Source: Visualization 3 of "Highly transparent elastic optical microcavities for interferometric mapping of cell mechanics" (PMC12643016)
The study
The authors build a soft, gold-free elastomer layer on Ta2O5-coated glass and use it for elastic resonator interference stress microscopy (ERISM). Cells sit on the elastomer; light interference gives the local layer thickness, and hence how far the surface is displaced up or down. No label is needed.

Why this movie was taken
It is one of the long time-lapses of NIH-3t3 mouse fibroblasts cultured on the device in an on-stage incubator (37°C, 5% CO2). Left: phase contrast image. Right: ERISM displacement map of the same field. The colour bar runs from -30 (dark purple, downward) through 0 (orange) to 30 (white-yellow, upward), in nm according to the paper. One measurement every 10 min for 12 h; the printed clock runs from 0 to 720 min. Scale bar 50 µm. The substrate is given as about 30 kPa in the methods and about 34 kPa in a related figure, where the coating is fibronectin-gelatin; neither is stated for this movie itself. The time between seeding and the first frame is also not stated for this movie.

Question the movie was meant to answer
How do the fibroblasts, and the substrate displacement around them, behave over 12 hours on this device?

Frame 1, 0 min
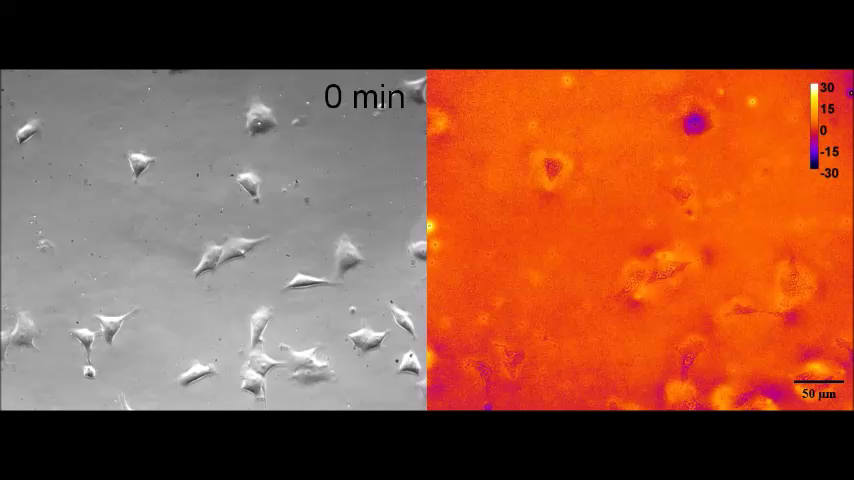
NIH-3T3 fibroblasts grip their substrate through integrins, which cluster into adhesions coupled to actin. Myosin II contracts that actin, so a spread cell pulls inward at its edges while the tensed cortex and nucleus can press down beneath the body; migrating amoeboid cells pull up at front and back and push down under the centre in this way (PMC3762859). Migration depends on this loop: the front protrudes and adheres, the body contracts, and the rear lets go. ERISM reads the vertical part of the load as nanometre dips and rises in the elastomer; in-plane traction, usually the larger component in fibroblasts, shows only indirectly. The next 12 h will test how these loads shift as cells move, meet or divide.

The cells are already attached and polarised: most are triangular or spindle-shaped with drawn-out tips, so they are past initial spreading. They are sparse, with a touching pair mid-field and a small cluster below it. Most of the cell-free elastomer sits near zero, while one upper triangular cell has a shallow dip ringed by a raised halo, consistent with pushing under the body and pulling at the edge, though a nearly incompressible layer would also bulge around a dent. A more compact cell nearby lies over the deepest pit, about 13 nm deep across its core. Concentrated downward load could cause it, but a bright speck sits within the pit, so a particle or flaw in the elastomer is possible too. The crowded lower cells give mixed rises and dips, so individual contributions cannot be separated there.

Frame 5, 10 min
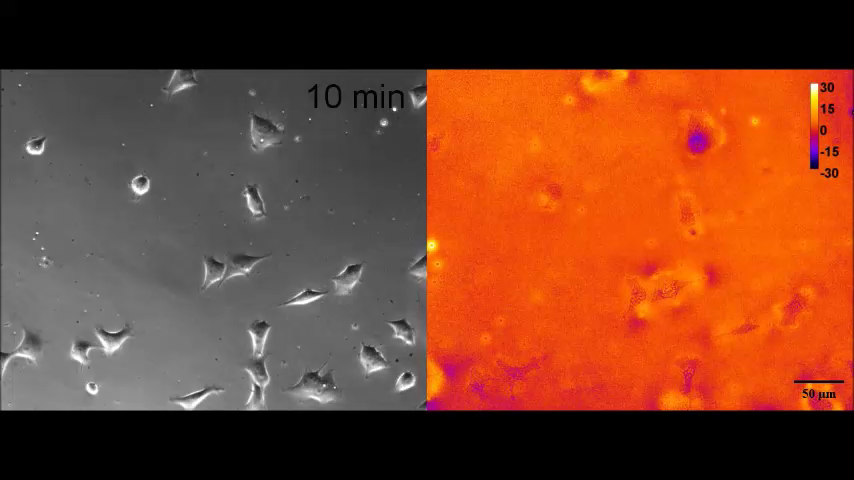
Two fibroblasts have pulled in and rounded up while most others kept their grip. The upper triangular cell, drawn into corners at 0 min, is now a bright, compact sphere, and the dip and raised halo beneath it have faded to a weak trace. Shape and load falling together suggest it dismantled its edge adhesions, so cortical myosin no longer pulls on the elastomer; early mitotic rounding, detachment or handling stress could all do this. The upper-left cell also rounded.

The central pair went the other way: raised patches along the cells with dips beyond their outer tips have sharpened, as expected when inward traction heaps elastomer under a cell and stretches it outside. Below them, the spindle cell's tail seems to have shortened away from its neighbour, while the lower-right cells look more jagged, probably from edge remodelling. The deep pit persists under its cell. Debris, cells and the pit, with the speck inside it, all shifted together by nearly 20 µm, so that shared movement is not migration, and the pit keeps its place relative to the substrate.

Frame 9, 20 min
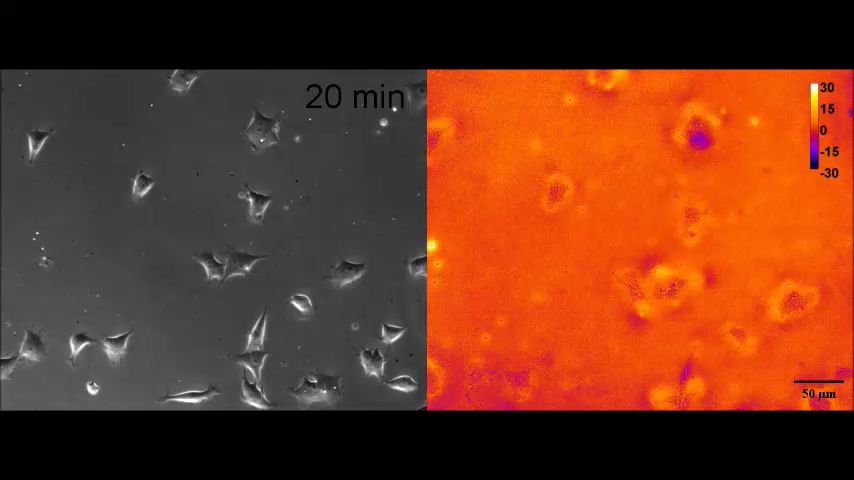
The two fibroblasts that rounded up have respread and are loading the elastomer again. The upper one has corners instead of a smooth sphere, and a dip with a raised ring has returned beneath it. The upper-left cell is triangular again, with a new rise and dip at the map's edge. Recovery within 10 min, without division, makes my earlier suggestion of mitotic rounding unlikely. Adhesion release and regrowth, perhaps after a transient disturbance, fits better.

The right-hand spindle cell now does the reverse: both tips have retracted into a compact body, leaving a small dip and faint rim. Its neighbour has broadened, and its ring has strengthened, consistent with stronger edge pulling. The cell over the deepest pit has also spread into several points with a fuller ring, while the pit remains off-centre, so spreading has not relieved that local load.

In the lower-left pair, the thin bridge has parted, probably because contraction outpulled a weak contact.

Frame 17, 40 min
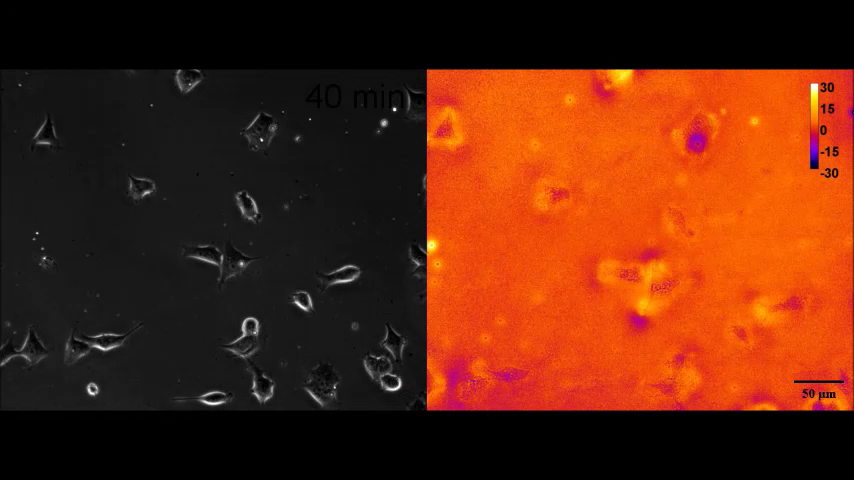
Individual fibroblasts keep cycling between gripping and letting go, each on its own schedule. The upper-left cell rounded again at 30 min, its map signal fading, then was triangular at 40 min with a dip and strong ring. A repeat, out of step with its neighbours, weakens my one-off disturbance idea and favours intrinsic cycles of adhesion and contractility. The cell below the deep-pit cell has narrowed into a smooth oval with only a weak imprint. The pit persists although its surrounding rim has weakened, so pit and rim need not rise and fall together.

The broad right-hand cell is now tapered, and its ring has given way to a rise at the thin end and a dip toward the blunt end, probably traction polarising. In the central pair, one cell's tip has a strong rise with a deep dip beyond it, as inward pulling predicts.

The parted lower-left pair rejoined by 30 min, so that break was brief. In the lower cluster a fibroblast has rounded; release or early mitosis is possible.

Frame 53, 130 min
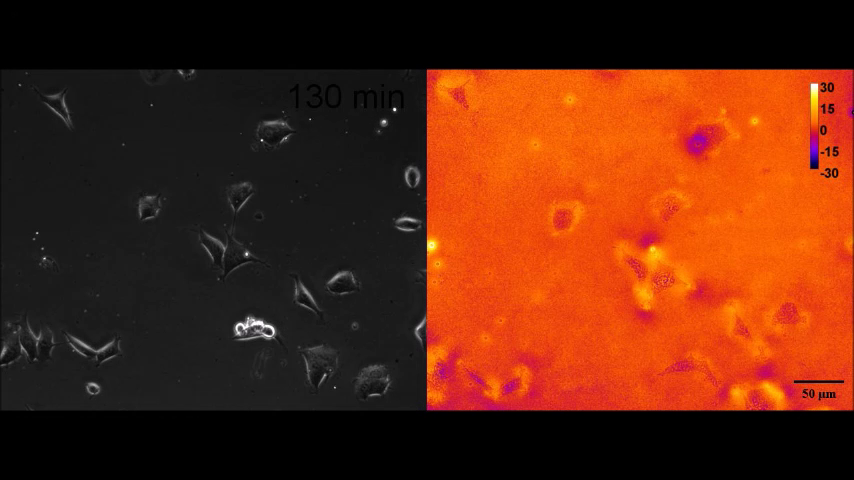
The fibroblasts are dividing, rearranging contacts and changing grip. At lower left, one cell became a smooth sphere from about 60 to 80 min and then two equal, abutting round bodies at 90 min; by 100 they were spreading apart as a linked pair. That is the picture of cytokinesis, although the cleavage itself falls between measurements. The half-hour of rounding fits mitosis, in which cells disassemble their focal adhesions before rounding (PMC9106588).

The lower cluster has lost most of its adhesion. One of its cells was a full sphere by 90 min and drew up against a second, domed cell; by 130 min they form a bright, blebbing aggregate with faint remnants, probably retraction fibres, where cells had spread. Blebs form where cortical pressure pushes membrane off weakened cortex, so late mitosis or cell death is possible.

The central triangular cell kept pulling at its corners, with dips outside its tips, while its left partner detached and later returned. The cell above respread and now reaches it by a thin process.

The deep pit stayed nearly fixed while its cell extended away, leaving it at the cell's edge with the stationary bright speck still inside it. That weakens my reading of pure downward body load; a persistent anchor or substrate-fixed particle could contribute, although the pit has become slightly shallower.

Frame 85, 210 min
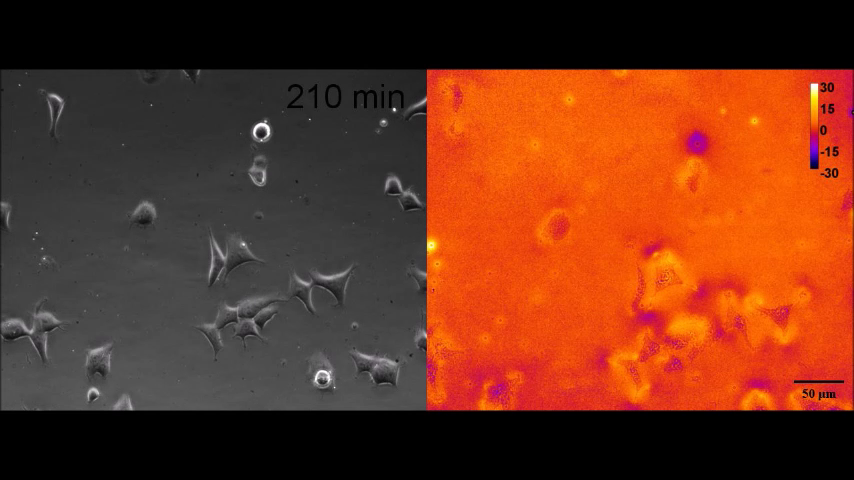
The bright, blebbing aggregate has become a working group of fibroblasts again, so the cell death I offered at 130 min is now unlikely. Cells emerged and flattened from 140 min, one sphere lingered at 150, and by 170 at least four spread cells occupied the site. This probably followed one or more divisions, although no cleavage furrow was seen within the clump. Their adhesions soon carried load, since strong rises with flanking dips developed there by 170–180 min. By 210 min one cell had pulled apart from the group, while the right-hand pair met and spread.

Two other fibroblasts have rounded: a lower one by 180 min and the deep-pit cell by 190. Both remain spheres, outlasting the earlier 10 min episodes, which favours mitotic entry, though detachment remains possible. The pit cell's raised rim has faded, as lost edge traction predicts, yet the pit stays fixed and about 12 nm deep. Its centre lies roughly 10 µm from the sphere's centre, at the cell's margin and around the bright speck, so the sphere's weight or pressing is an unlikely cause and a substrate-fixed particle or persistent anchor is favoured.

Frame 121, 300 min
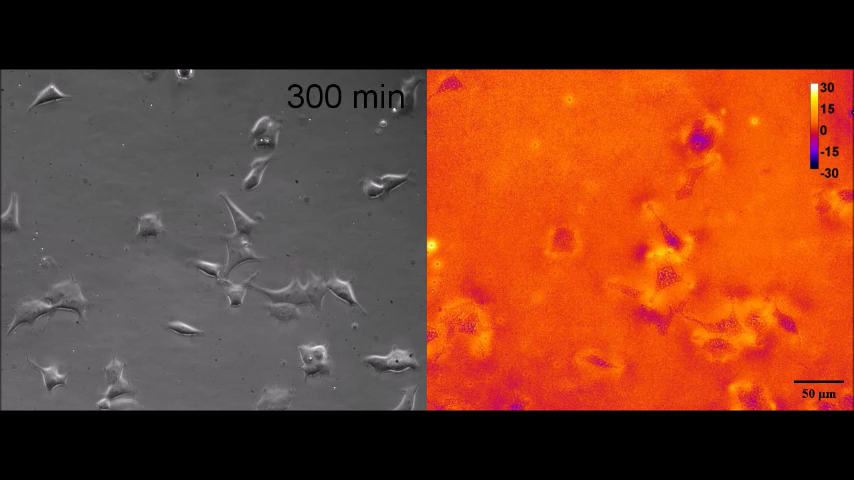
Both rounded fibroblasts have divided, as far as the shapes can show, and their daughters have re-adhered. The lower sphere became two equal, abutting round bodies at 220 and 230 min, then a broad, spreading body by 240, although an adjacent cell obscures the final count. The deep-pit sphere turned blebby and two-lobed at 220, was two separate bodies at 230, and stretched into two linked, elongated cells at 240–250.

Those daughters moved off the pit, which gives the clearest test so far. From 230 to 280 min the bright speck lay on bare elastomer beside them, and the pit stayed around it, about 12 nm deep to 270. A load from the overlying cell cannot hold it, so a particle or flaw fixed in the elastomer is the likeliest cause. The pit became shallower, about 8 nm, at 280–290 as the pair reorganised at its margin, so neighbouring traction can still modify it. A patchy raised rim is back by 300 min, as renewed edge traction predicts.

The lower group loosened: by 270 min one cell had left as a spindle with a weak imprint, while others stretched into a chain. The central cell's partner swung outward, then spread above it, building a strong ring by 280 before tapering again. The isolated mid-left cell kept reshaping its edge and ring but barely travelled, probably because its roughly balanced inward pulls favour no direction.

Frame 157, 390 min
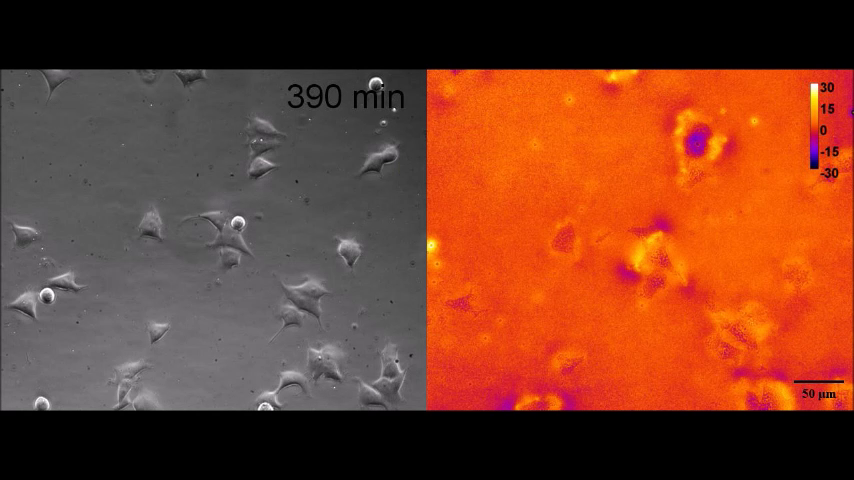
The fibroblasts are dividing and loosening shared contacts, and several have let go of the elastomer. The right-hand cell of the chain became a smooth sphere by 310 min, and the map beneath it fell to near zero, as lost adhesion predicts. It stayed round to 340, then appeared as two blebbing bodies at 350, a domed and an elongated body touching at 360 and a linked, many-armed shape at 370, so it probably divided after about 40 min of rounding. By 390 they form one compact mass with a weak imprint, so whether both daughters are still there cannot be counted. At lower right, another sphere seen to 340 was two abutting round bodies at 350 and spread cells by 360, a second probable division.

The central group and the chain stayed linked by a thin process to 360 min, with a dip of about 10 nm between them at 330–350, probably where opposing pulls stretched and thinned the substrate. The link had parted by 370, and that dip halved.

By 390 the upper central cell and one left-hand cell are spheres, either entering mitosis or releasing adhesions. The left group's broad ring has largely gone. The deep pit persists within a strengthened ring, so the cell now covering it again pulls at its edges.

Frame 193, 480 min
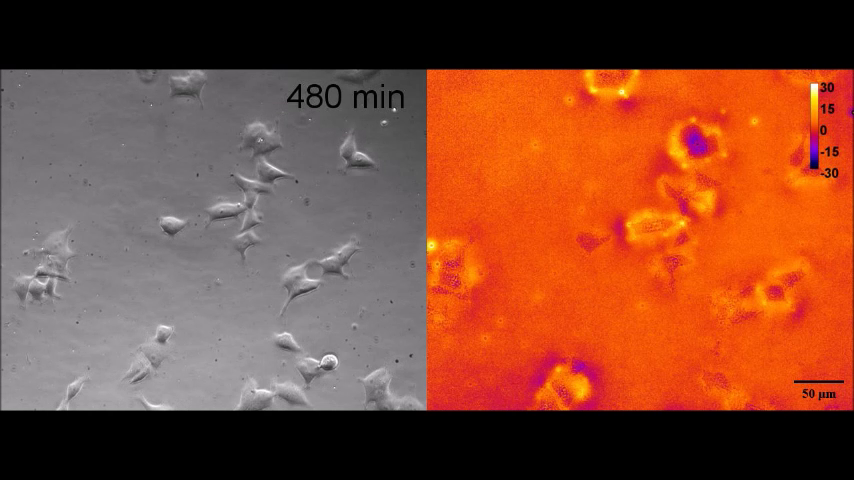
Both cells that were spheres at 390 min went on to divide, as far as the shapes can show. The upper central sphere stayed round to 440 min, became two smaller, blebbing bodies stacked together at 450, separated at 460, and spread cells occupied the site by 480; its rounding lasted close to an hour. In the left-hand group, the sphere gave way to two abutting small bodies at 420 while a neighbour also rounded. That neighbour was a large sphere at 440–450, a blebbing oval at 460 and a string of smaller bodies at 470, and by 480 the group was a crowd of at least five flattened cells, so a second division there is likely.

Respreading cells rebuilt adhesions and reloaded the elastomer. A patchy ring returned under the left group from 450, and the central group's shared rise has separated into distinct imprints, the strongest ringing its elongated left-hand cell.

One of the deep-pit pair migrated down toward the central group, yet the pit stayed under its partner, around the same speck. At lower right, another cell has newly rounded, for reasons still unclear.

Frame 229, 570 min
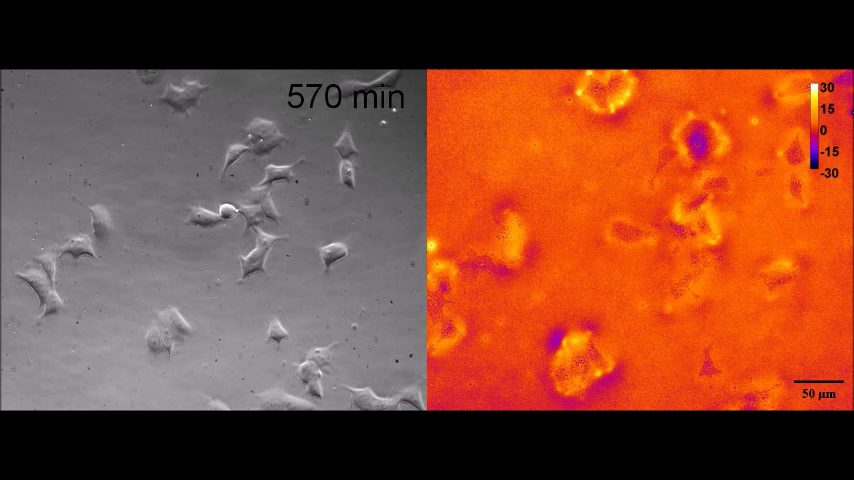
The left-hand fibroblasts are dispersing from a crowd into a loose chain, led by one cell with a polarised front. A broad rise gathered along the group's outer edge by 510 min. By 540–550 it belonged to one crescent-shaped cell, which had pulled away toward the central group by 570, covering roughly 45 µm in the last 40 min. The rise, about 10 nm, lies behind its curved front, with a dip ahead: probably adhesions under a lamellipodium dragging elastomer rearward as the cell advances. Unlike the isolated cell's closed ring, this lopsided load accompanies real travel.

The lower-right sphere became two abutting bright bodies at 510 and flattened by 520, so it probably divided. One cell of the right-hand pair separated, rounded at 500–520, lengthened into a bright bar at 530, became two lobes at 540 and gave spread cells by 550; elongation before splitting favours division. Another central cell is now round.

The deep-pit cell's ring collapsed at 530–550 while the pit beneath it deepened to about 20 nm, its greatest depth, before both returned to their usual range by 560–570. The pit's place is fixed, but its depth evidently responds to the cell; a shift from edge pulling to pressing, or local contraction around the speck, could do this.

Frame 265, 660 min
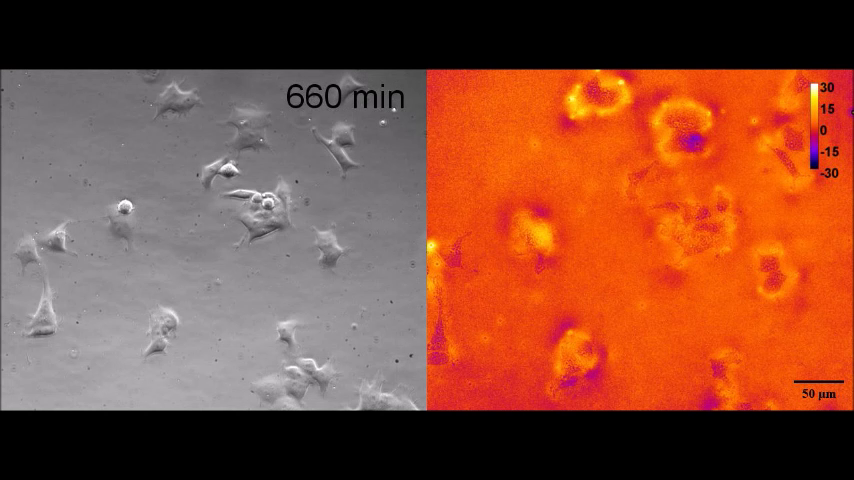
The deep-pit fibroblast is shifting away from its pit. Its traction ring broadened by 630 min and moved toward the upper left, while the pit stayed around the same stationary speck and ended at the cell's margin, near the ring's edge. This repeats what the daughter pair showed at 230–280 min: the cell's load travels with its adhesions, and the pit does not.

The central sphere held its shape to 630 min, then became two equal, blebbing bodies at 640 that remained as smaller lobes over flattened neighbours at 660. Division fits, since dividing cells often bleb, but apoptosis is possible; respreading would favour division. The cells around it drew into a compact patch with only weak, mixed displacement.

The compact right-hand cell spread by 600 min and built a ring of about 15 nm, which had roughly halved by 660 as the cell narrowed: another grip cycle with little travel. The left leader lost its polarised load by 610–620, showed a broad ring at 640, then a concentrated rise at 660, with a bright sphere of unresolved origin at its edge.

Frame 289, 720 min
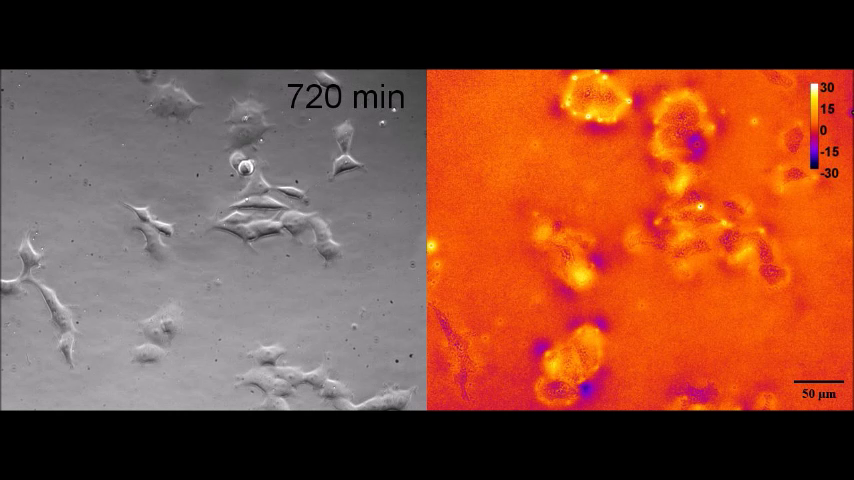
The central fibroblasts have re-established their grip, and the blebbing pair from 660 min now reads as a division rather than apoptosis: its lobes flattened by 680–690, leaving elongated cells that carry load in patchy rises and reach the right-hand cell by 700. The bright sphere at the left leader became two-lobed at 680, then spread cells occupied the site; division or simple re-adhesion fits. Their rise, an arc at 690, concentrated at one end with dips beyond, reaching about 18 nm, as traction became focused there.

The cell at the field's top edge spread into a complete ring with bright points of about 20 nm along it, probably clustered adhesions. The lower cell built stronger rises, with dips outside its corners and one of about 20 nm beside its lower neighbour, as inward pulling predicts. The cell below the deep-pit cell has stayed rounded since about 670, cause unclear.

The pit held its place to the end, and its cell's edge has now drawn clear of it. Over 12 h, the cells stayed motile, and most re-adhered after rounding; their loads came and went with adhesion, unlike the pit's position. The share of elastomer displaced by more than 4 nm, leaving out the pit, rose from about 2% in the first hour to between 8 and 9% in the last, so the culture as a whole is pulling over more of its substrate than when it began.

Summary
Fibroblasts grip through integrin adhesions and pull with actomyosin; ERISM reads the vertical part of that load. Spread cells typically raised the elastomer around their edges, with dips beneath the body or beyond their tips, as inward pulling predicts. Losing adhesion mostly erased this imprint, and respreading restored it.

In the first 40 min, several cells rounded and respread within about 10 min. Longer rounding, mostly 30 to 70 min, repeatedly ended in two abutting, similar bodies that then spread: at 90 min, in two cells at 220, in two at 350, then at 420, 450, 510, 540 and 640. These are very probably divisions. A lower cluster became a blebbing aggregate by 130 min, then at least four spread cells by 170. Cells also linked and parted: a thin process between two groups broke by 370 min and the dip between them faded. Around 570 min a crescent-shaped cell travelled with a lopsided load, unlike the ringed cells that stayed put. Loads grew over the movie: elastomer displaced by more than 4 nm, leaving out one fixed pit, rose from about 2% of the mapped area in the first hour to 8–9% in the last.

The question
The movie answers the question partly. Over 12 h the fibroblasts stayed motile, changed partners, mostly re-adhered after rounding and very probably divided many times. Displacements stayed local and followed adhesion: the central pair's rise and outer dip at 40 min, the isolated cell's ring at 300, separate central imprints at 480, and strong rings with flanking dips at 720. Cell-free elastomer stayed near zero, so the device tracked changing loads throughout. One pit did not follow the cell above it.

The movie does not give in-plane traction, separate loads in crowded groups, or resolve events faster than 10 min. The map covers a slightly smaller field than the phase image, so loads of cells at the edges are missed. Without a nuclear marker or control, chromosome segregation and any effect of the device on cell health remain unproven.

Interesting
1. The deep pit surrounded a stationary bright speck from start to end, and moved with the debris when the field shifted at 10 min. It stayed while its cell rounded and divided, and at 230–280 min it lay on bare elastomer. A fixed particle or flaw in the elastomer is therefore likely, and I am confident that the cell's weight or ordinary edge traction does not hold it. Its depth still changed, from about 8 nm at 280–290 to about 20 nm at 530 when the cell's ring collapsed, so the cell probably loads it too. Detaching the cells with trypsin would show what remains.

2. Some cells rounded for about 10 min and recovered without dividing, repeatedly and out of step. This could be intrinsic contractility pulses or weak adhesion; early handling stress may contribute. I am moderately sure it is not mitosis. RhoA and paxillin reporters with minute-scale imaging, plus ROCK inhibition, would help.

3. The several-fold growth in loaded area is uneven. At 720 min, broad cells carry strong rings, some with bright points near 20 nm, while the lower-left elongated chain leaves mainly faint dips. More cells, broader spreading or adhesions maturing in cells that stay put could each contribute, and shape may set how much load is vertical. This is tentative; combined traction microscopy, ERISM and vinculin imaging on micropatterns would test it.

